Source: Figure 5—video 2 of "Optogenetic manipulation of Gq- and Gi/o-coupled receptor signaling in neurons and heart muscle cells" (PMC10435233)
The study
The authors express light-sensitive animal rhodopsins that couple to G proteins in zebrafish neurons or heart muscle cells, and test what light does to swimming or the heartbeat.

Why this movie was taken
It tests light of two wavelengths on one rhodopsin, lamprey parapinopsin (LamPP, Gi/o-coupled), made in heart muscle cells. One 4-day-old, pigment-deficient larva, Tg(myl7:GAL4FF);Tg(UAS-hsp70l:LamPP-Flag-P2A-TagCFP, myl7:mCherry), is held in agarose. Single greyscale panel; heart movement is the readout, and the grey level is not stated to report any marker (TagCFP and mCherry are also made in the heart). The heart area gets 405 nm light (0.5 mW/mm², 1 s; purple circle), then 470–495 nm light through a fluorescence filter (blue square). The printed clock runs from −2 s to about 18 s; zero is probably the start of the 405 nm light, but this is not stated. The heart is not labelled in the frames seen. No scale bar.

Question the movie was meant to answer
Does the heartbeat change with light of each wavelength, and if so how and when?

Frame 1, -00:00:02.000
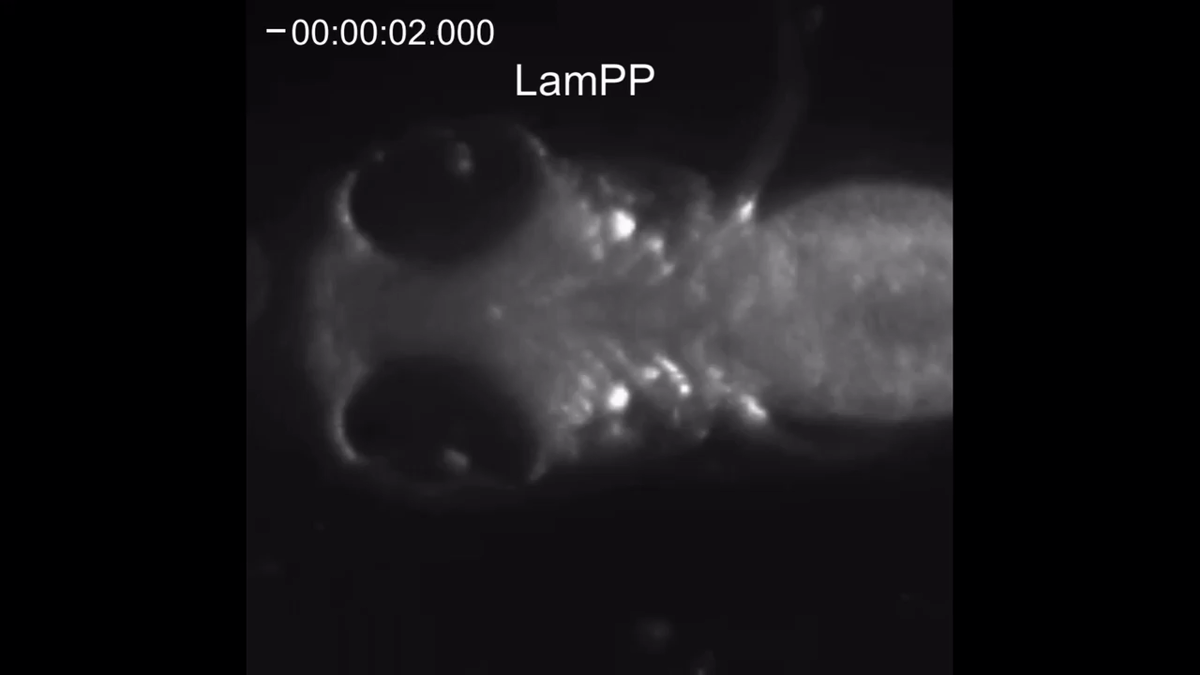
The heart of this 4-day-old larva is a two-chambered pump on the ventral midline, between the head and the yolk. At this age, pacemaker cells at the venous inflow normally depolarise spontaneously two to three times a second, and gap junctions carry each action potential through the atrium and then, after a delay, the ventricle. Vagal acetylcholine slows this rhythm through Gi/o-coupled muscarinic receptors.

Here the cardiomyocytes also carry LamPP, which in other work is bistable: violet light switches it to a stable Gi/o-activating form, and longer wavelengths return it to the inactive state. If it couples as expected, released Gβγ should open inward-rectifier K⁺ (GIRK) channels and hyperpolarise the cells, while Gαi/o lowers cAMP; either would slow or silence the pacemaker. The experiment asks whether 405 nm light does this, and whether 470–495 nm light undoes it.

The larva is now unstimulated, two seconds before clock zero, with no light marker over the heart, so LamPP is presumably mostly dark and inactive. The eyes, the paired bright structures behind them (probably including otoliths) and the broad trunk or yolk region place the heart near the midline between them, but its chambers cannot be resolved. One frame cannot show beating, so a baseline rhythm is expected rather than demonstrated.

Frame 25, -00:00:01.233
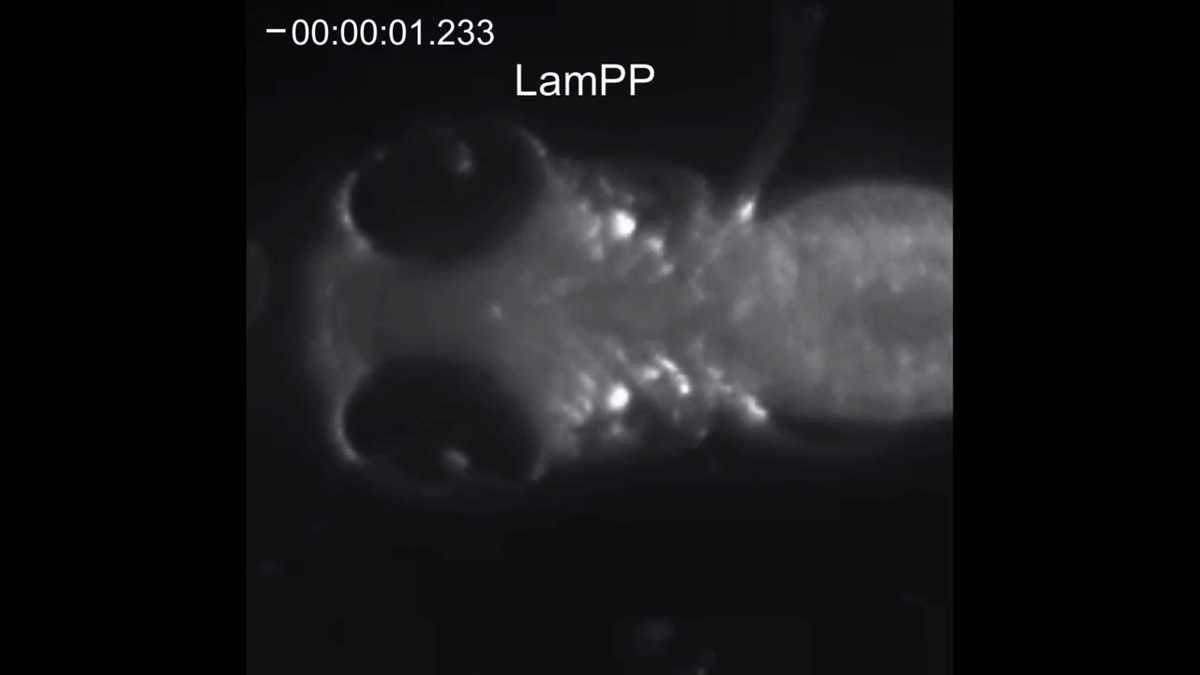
The heart is beating quickly and regularly before any light. On the midline, between the gill region and the front of the yolk, its tissue pulses at about −1.90, −1.63 and −1.43 s, with another pulse building at −1.23 s. That is a little over four beats per second by the printed clock, faster than the two to three usual at this age. The pacemaker is therefore free-running, as expected with LamPP still largely in its dark, inactive form.

Each beat is a brief brightening of the anterior heart, probably the ventricle, lasting one sampled moment (67 ms) in a cycle of three or four. The tissue nearer the yolk, probably the atrium and venous inflow, pulses with it at a different phase, as expected when excitation crosses the chambers in sequence. The chamber walls are too blurred to say which moment is systole.

The row of bright spots to one side, behind the eye, loses its shape near −1.63 s and re-forms by −1.43 s. That happens once while the heart beats several times, so it is more likely a small gill, jaw or fin-base movement than a heartbeat. This fast midline rhythm, not the spots, is the baseline for judging the 405 nm pulse.

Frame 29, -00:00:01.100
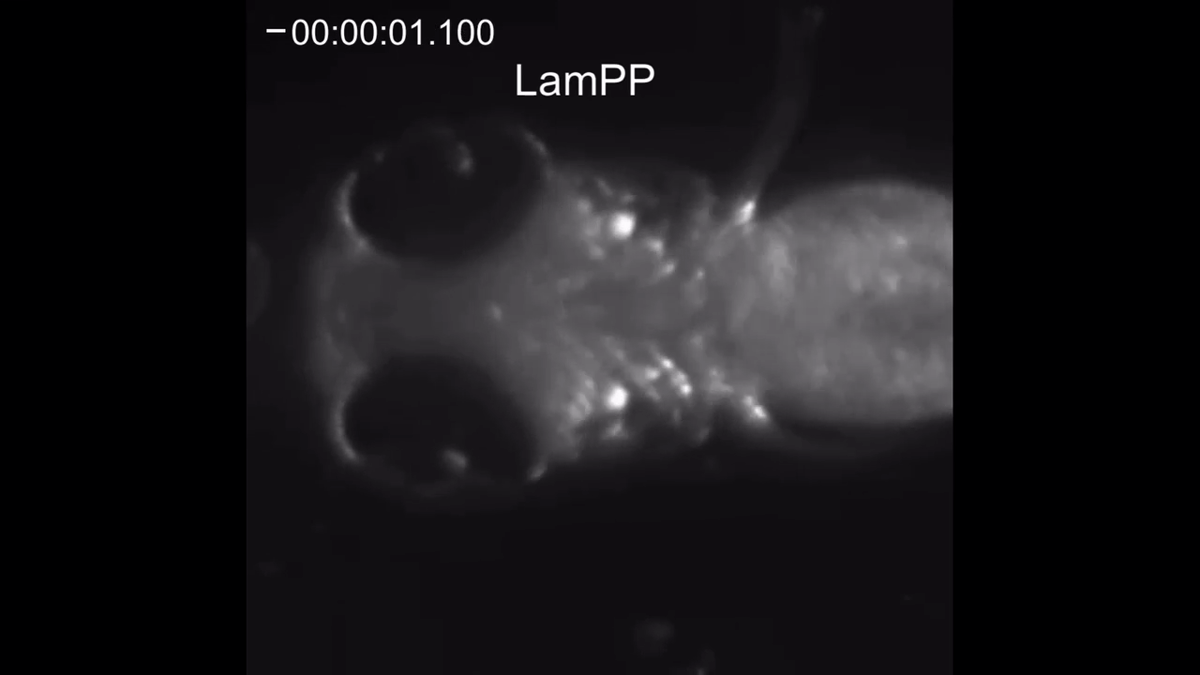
The larva makes a quick twitch of the head or jaw while its heart keeps beating. At −1.167 s the eyes shift slightly, the spots on the two sides of the head move in opposite directions, and the yolk front moves toward the head; almost everything is back by −1.100 s. A chamber contraction would not move the eyes or the yolk. A short burst of jaw, gill or trunk muscle, or a small head rotation, fits better, and it also explains why one presumed otolith dims as a neighbouring spot comes into view.

The heart's own pulse falls at about the same time: the anterior heart is already bright at −1.233 s and has returned to its resting level by −1.100 s. The twitch distorts this beat too much to time it well. It comes about a quarter of a second after the previous one, so the rhythm of roughly four per second is not visibly interrupted.

No light marker is present, so both movements are pre-stimulus behaviour. Head movement of this kind has to be separated from heartbeats in any later comparison.

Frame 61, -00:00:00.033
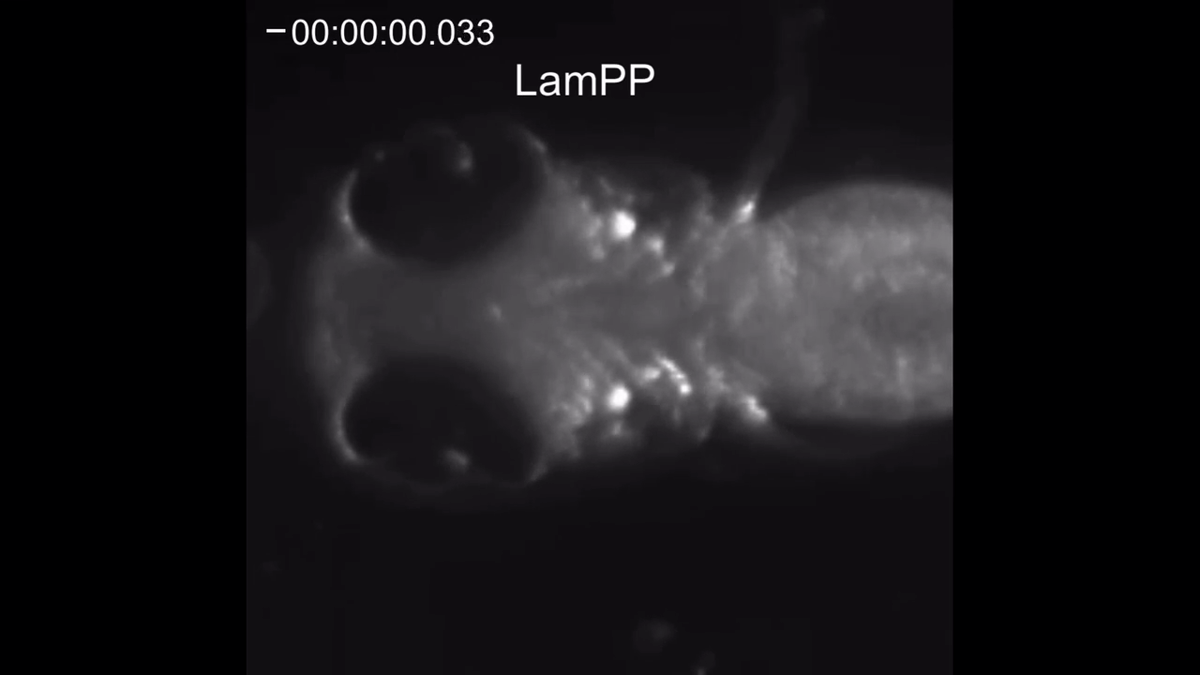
The heart beats steadily through this last second before the light. The anterior heart pulses at about −0.90, −0.63, −0.43 and −0.17 s, or 4.3 beats per second, and the tissue toward the yolk pulses with it. The pacemaker is firing at its own pace and each excitation is producing a contraction, which is the baseline the 405 nm pulse has to change.

The eyes and yolk border hold their places from about −0.57 s, and the row of spots behind the eye settles after the twitch. The rest of the larva is therefore quiet while the midline continues to pulse, and the pulsing cannot be a body movement. It also shows that the spots hardly register the heartbeat, so their stillness says little about the heart.

No light marker is present, so LamPP is presumably still largely inactive, with little Gi/o drive on the pacemaker.

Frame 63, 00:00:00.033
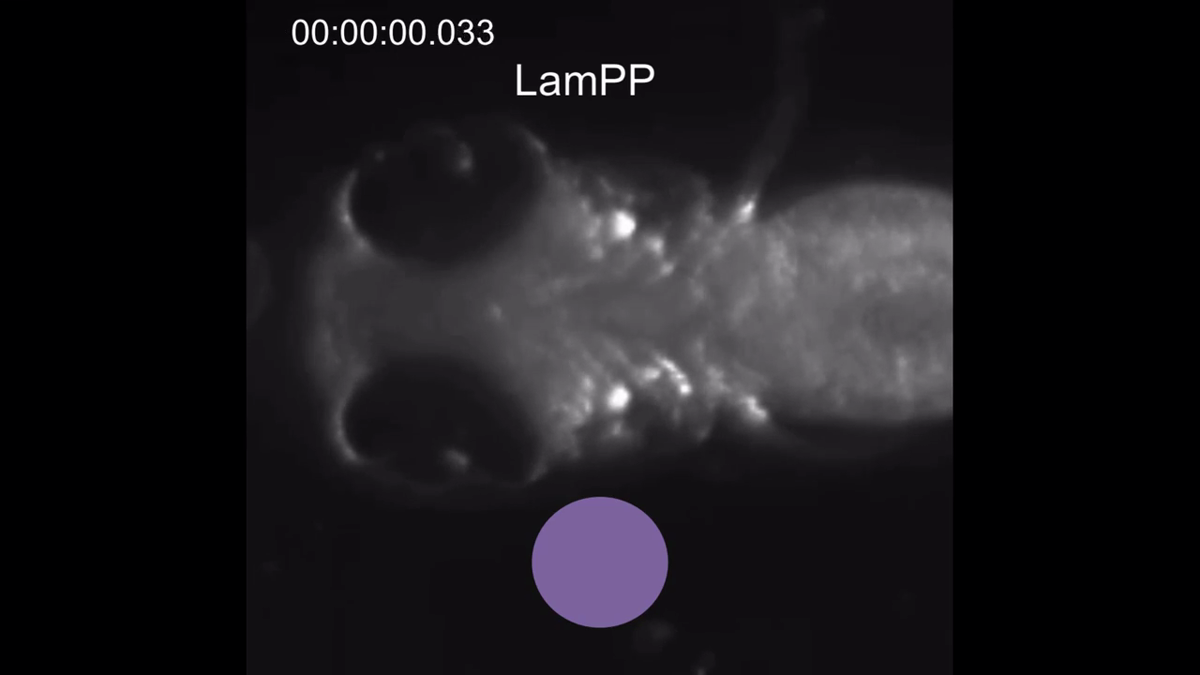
The 405 nm pulse has just begun as the heart makes another beat. The anterior heart brightens from its resting level at −0.033 s to the peak of its cycle at 0.033 s, about 0.2 s after the previous beat, so the rhythm is still on time. LamPP in the cardiomyocytes is probably starting to switch to its active form, but this beat must have been set in motion before the light. The light marker appears between the same two moments, supporting clock zero as light onset. It is drawn beside the larva rather than over the heart, so it reports timing, not the illuminated area.

The eyes, the bright spots behind them and the yolk border do not move, so the midline change is cardiac.

No effect is expected yet: rhodopsins isomerise almost instantly, but in other Gi/o-coupled systems, G-protein activation and Gβγ opening of GIRK channels typically take tens to hundreds of milliseconds. The test is whether the next beat arrives on schedule, about a quarter of a second from now.

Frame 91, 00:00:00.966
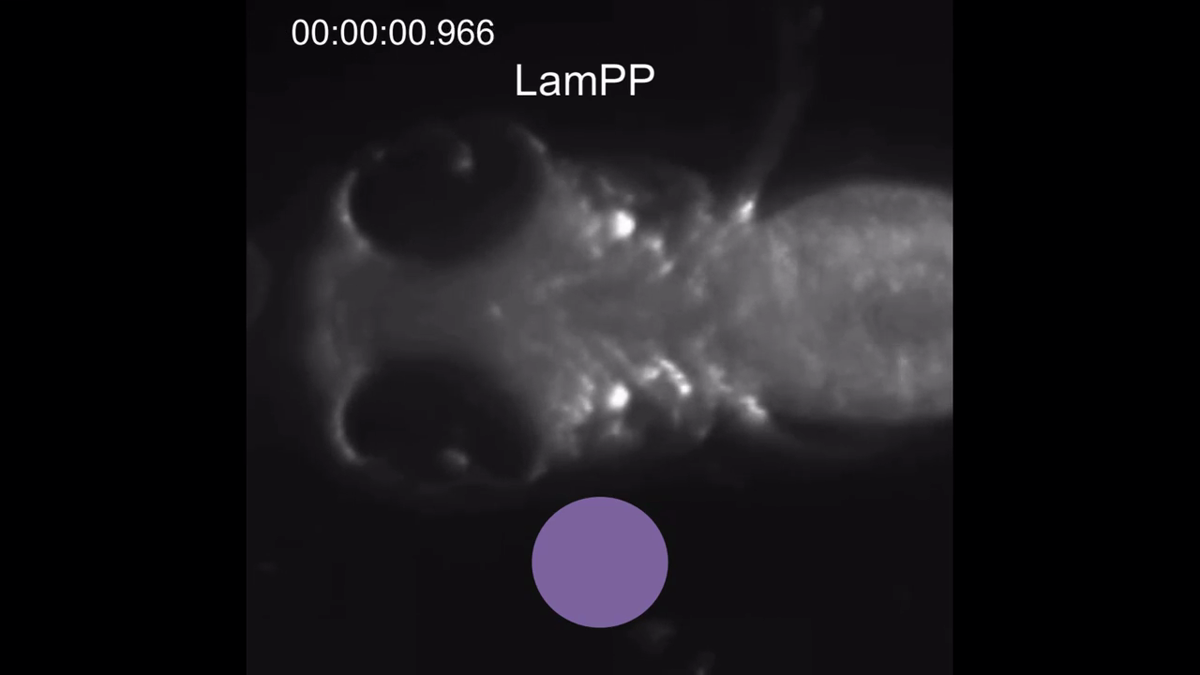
The heart stops within about one beat interval of the 405 nm light coming on. The beat that coincided with light onset is over by 0.10 s, the next was due at about 0.27 s, and neither it nor any of the roughly three after it appears by 0.966 s. An abrupt stop without gradual slowing suggests that the pacemaker cells were hyperpolarised below threshold.

This speed favours a direct channel action: active LamPP releases Gβγ, which opens GIRK channels, whereas a fall in cAMP would normally act more slowly. In mouse cardiomyocytes carrying another Gi-coupled opsin, light stopped beating in about 0.8 s and a GIRK blocker removed most of the effect (PMC8721037). This movie does not report the current itself.

Between about 0.3 and 0.75 s the anterior heart changes once more, slowly and smoothly, brightening to a level between its beating extremes and then holding it. The eyes are steady for almost all of that change, so it belongs to the heart; most likely a relaxed chamber fills passively as blood continues to arrive.

From about 0.8 s the whole larva jitters slightly, the eyes and spots together, which is not a heartbeat.

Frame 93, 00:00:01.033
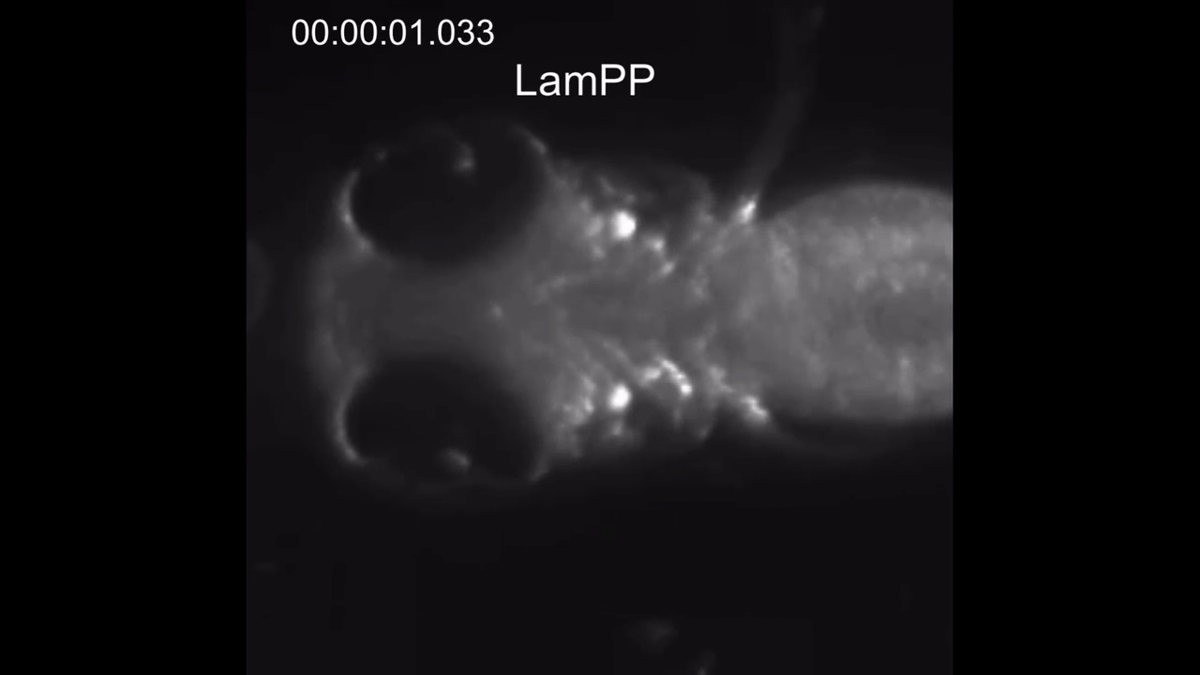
The 405 nm pulse has ended, but the Gi/o signal in the cardiomyocytes is probably still running. The light marker disappears between 0.966 and 1.033 s, matching a 1 s pulse that began at clock zero. LamPP's violet-activated form is thermally stable in other work, so the receptor should go on activating Gi/o in the dark, keeping GIRK channels open and the pacemaker cells hyperpolarised. A rhodopsin whose active form decays quickly would instead begin to release the heart soon after light-off.

The tissue around the presumed heart does not visibly change across these 67 ms: the chain of bright spots behind the eye, the presumed otoliths and the yolk border all keep their arrangement. This interval is far shorter than one beat, so it neither confirms arrest nor shows that the effect outlasts the light. Continued stillness over the coming seconds, followed by beat-like motion after 470–495 nm light, would be the stronger evidence.

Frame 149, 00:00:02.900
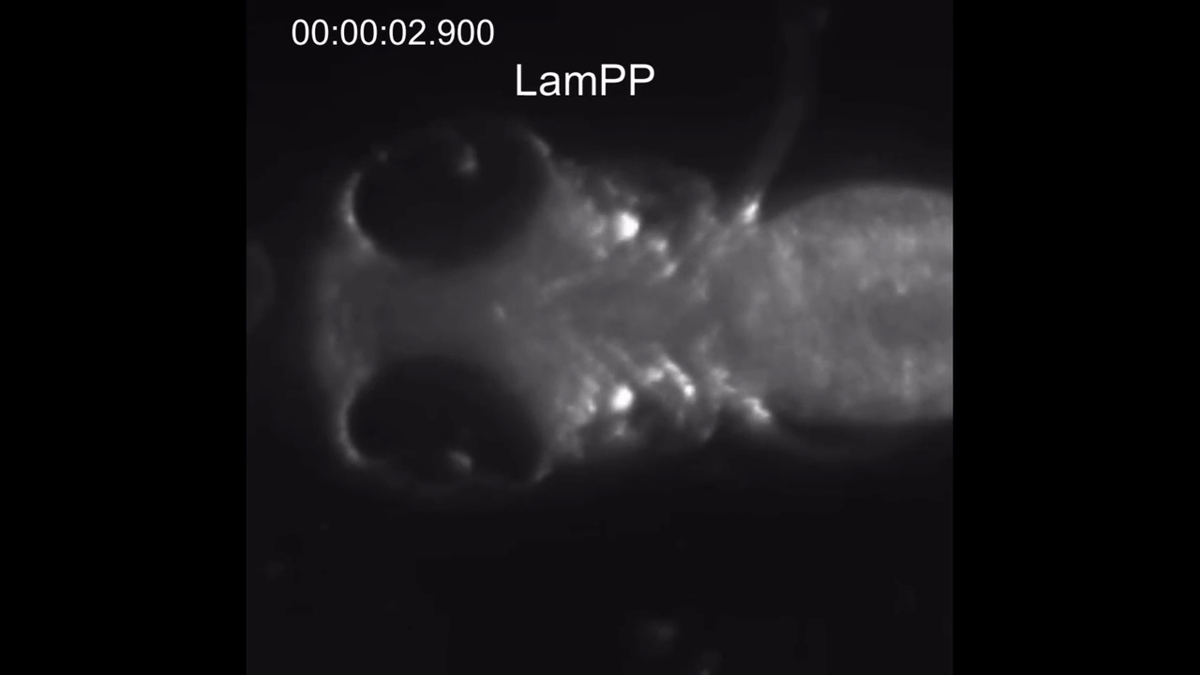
The heart remains arrested in the dark, nearly 2 s after the violet light ended. The midline tissue that pulsed about four times a second before the light now shows no pulse at all; about eight beats are missing from this interval, and its moment-to-moment change has dropped to about a quarter of the beating level.

The only displacement is shared by the eyes, the spots, the yolk and specks in the surrounding medium. Between about 1.4 and 1.8 s all of these step toward the tail by roughly 3% of an eye length. The whole preparation moved, and even this mechanical nudge did not trigger a beat.

This persistence fits LamPP staying active and holding GIRK channels open through Gi/o. It does not yet prove receptor stability, because G-protein shut-off, channel closure and especially cAMP recovery can lag behind receptor inactivation. A signal that ended with the light would, however, already be fading: with a different Gi-coupled opsin in mouse cardiomyocytes, beating was half recovered about 0.8 s after light-off (PMC8721037).

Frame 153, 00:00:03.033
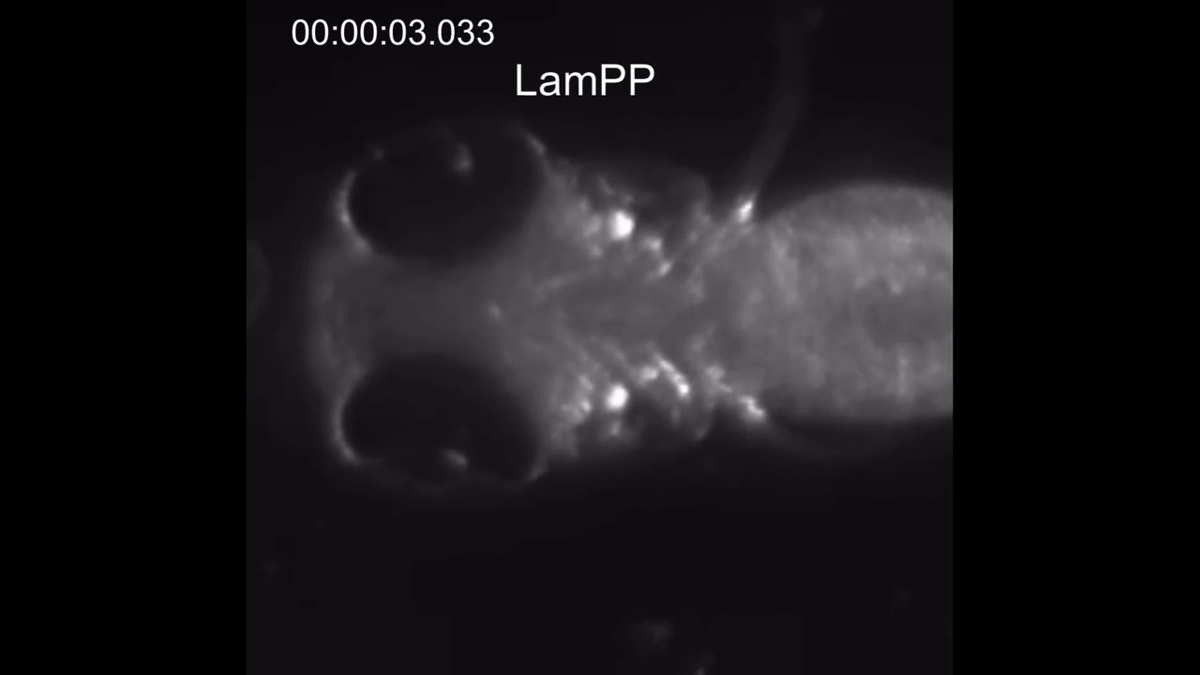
The heart shows no beat over these 133 ms, about 2 s after the violet pulse ended, and it is probably still held quiet by active LamPP and Gi/o signalling. The eyes, the bright spots behind them, the midline tissue and the yolk all shift together toward the head through the interval, by about 3% of an eye length, without changing their arrangement. This largely reverses the earlier step toward the tail. Specks in the surrounding medium move with them, so the sample or microscope was probably nudged. A contracting chamber would instead deform nearby tissue, and a body twitch would leave the specks behind.

The interval is about half of one beat at the rate seen before the light, so it adds little by itself to the case for arrest, though the nudge again evokes no contraction. No 470–495 nm marker has appeared, so LamPP has presumably not yet been driven back to its inactive state.

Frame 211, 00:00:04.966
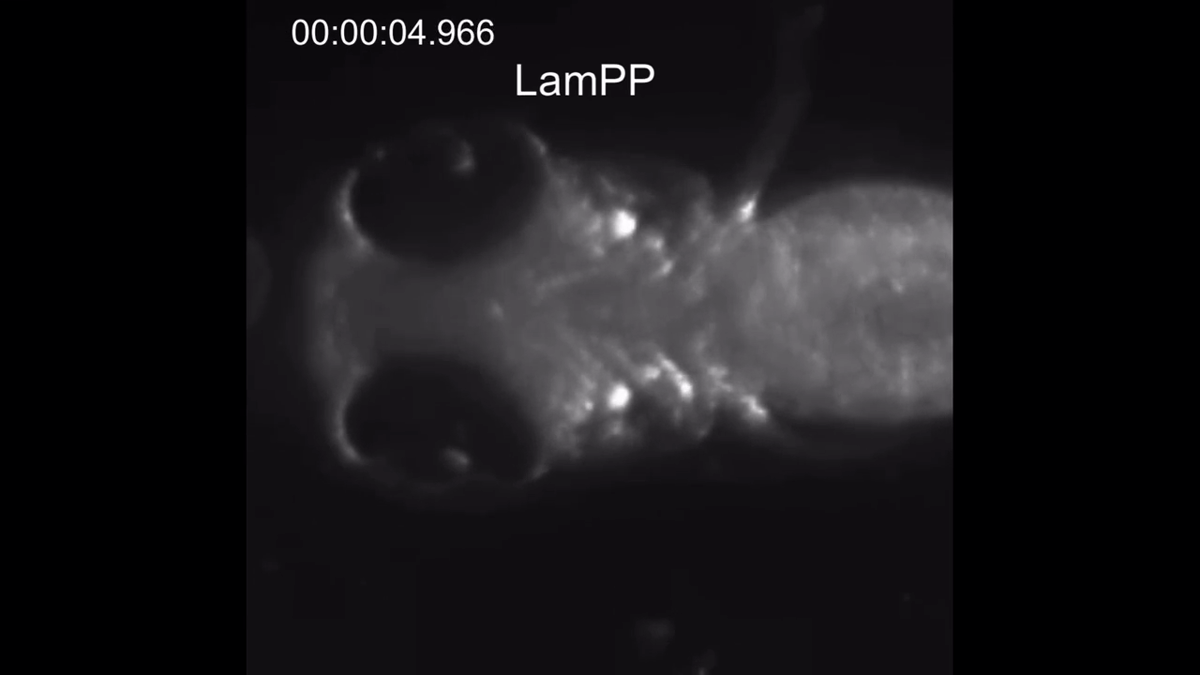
The heart stays arrested throughout, now almost 4 s after the violet pulse ended. The midline tissue shows no pulse from 3.033 to 4.966 s, although about eight beats would have fitted at the rate seen before the light. The eyes, spots and yolk only creep slightly toward the tail from about 4.5 s.

The longer silence favours LamPP that is still active. With a different Gi-coupled opsin in mouse cardiomyocytes, beating was half recovered about 0.8 s after the light went off (PMC8721037), so a signal that died with the violet pulse should have released the heart by now. Lamprey parapinopsin's active form, by contrast, is stable in the dark (PMC13094114). Slow cAMP recovery remains an alternative that darkness alone cannot exclude.

A larva this young can tolerate such a pause, since zebrafish survive at larval stages even without a functional circulation (PMC5944013).

No 470–495 nm marker has appeared, so reversal remains untested.

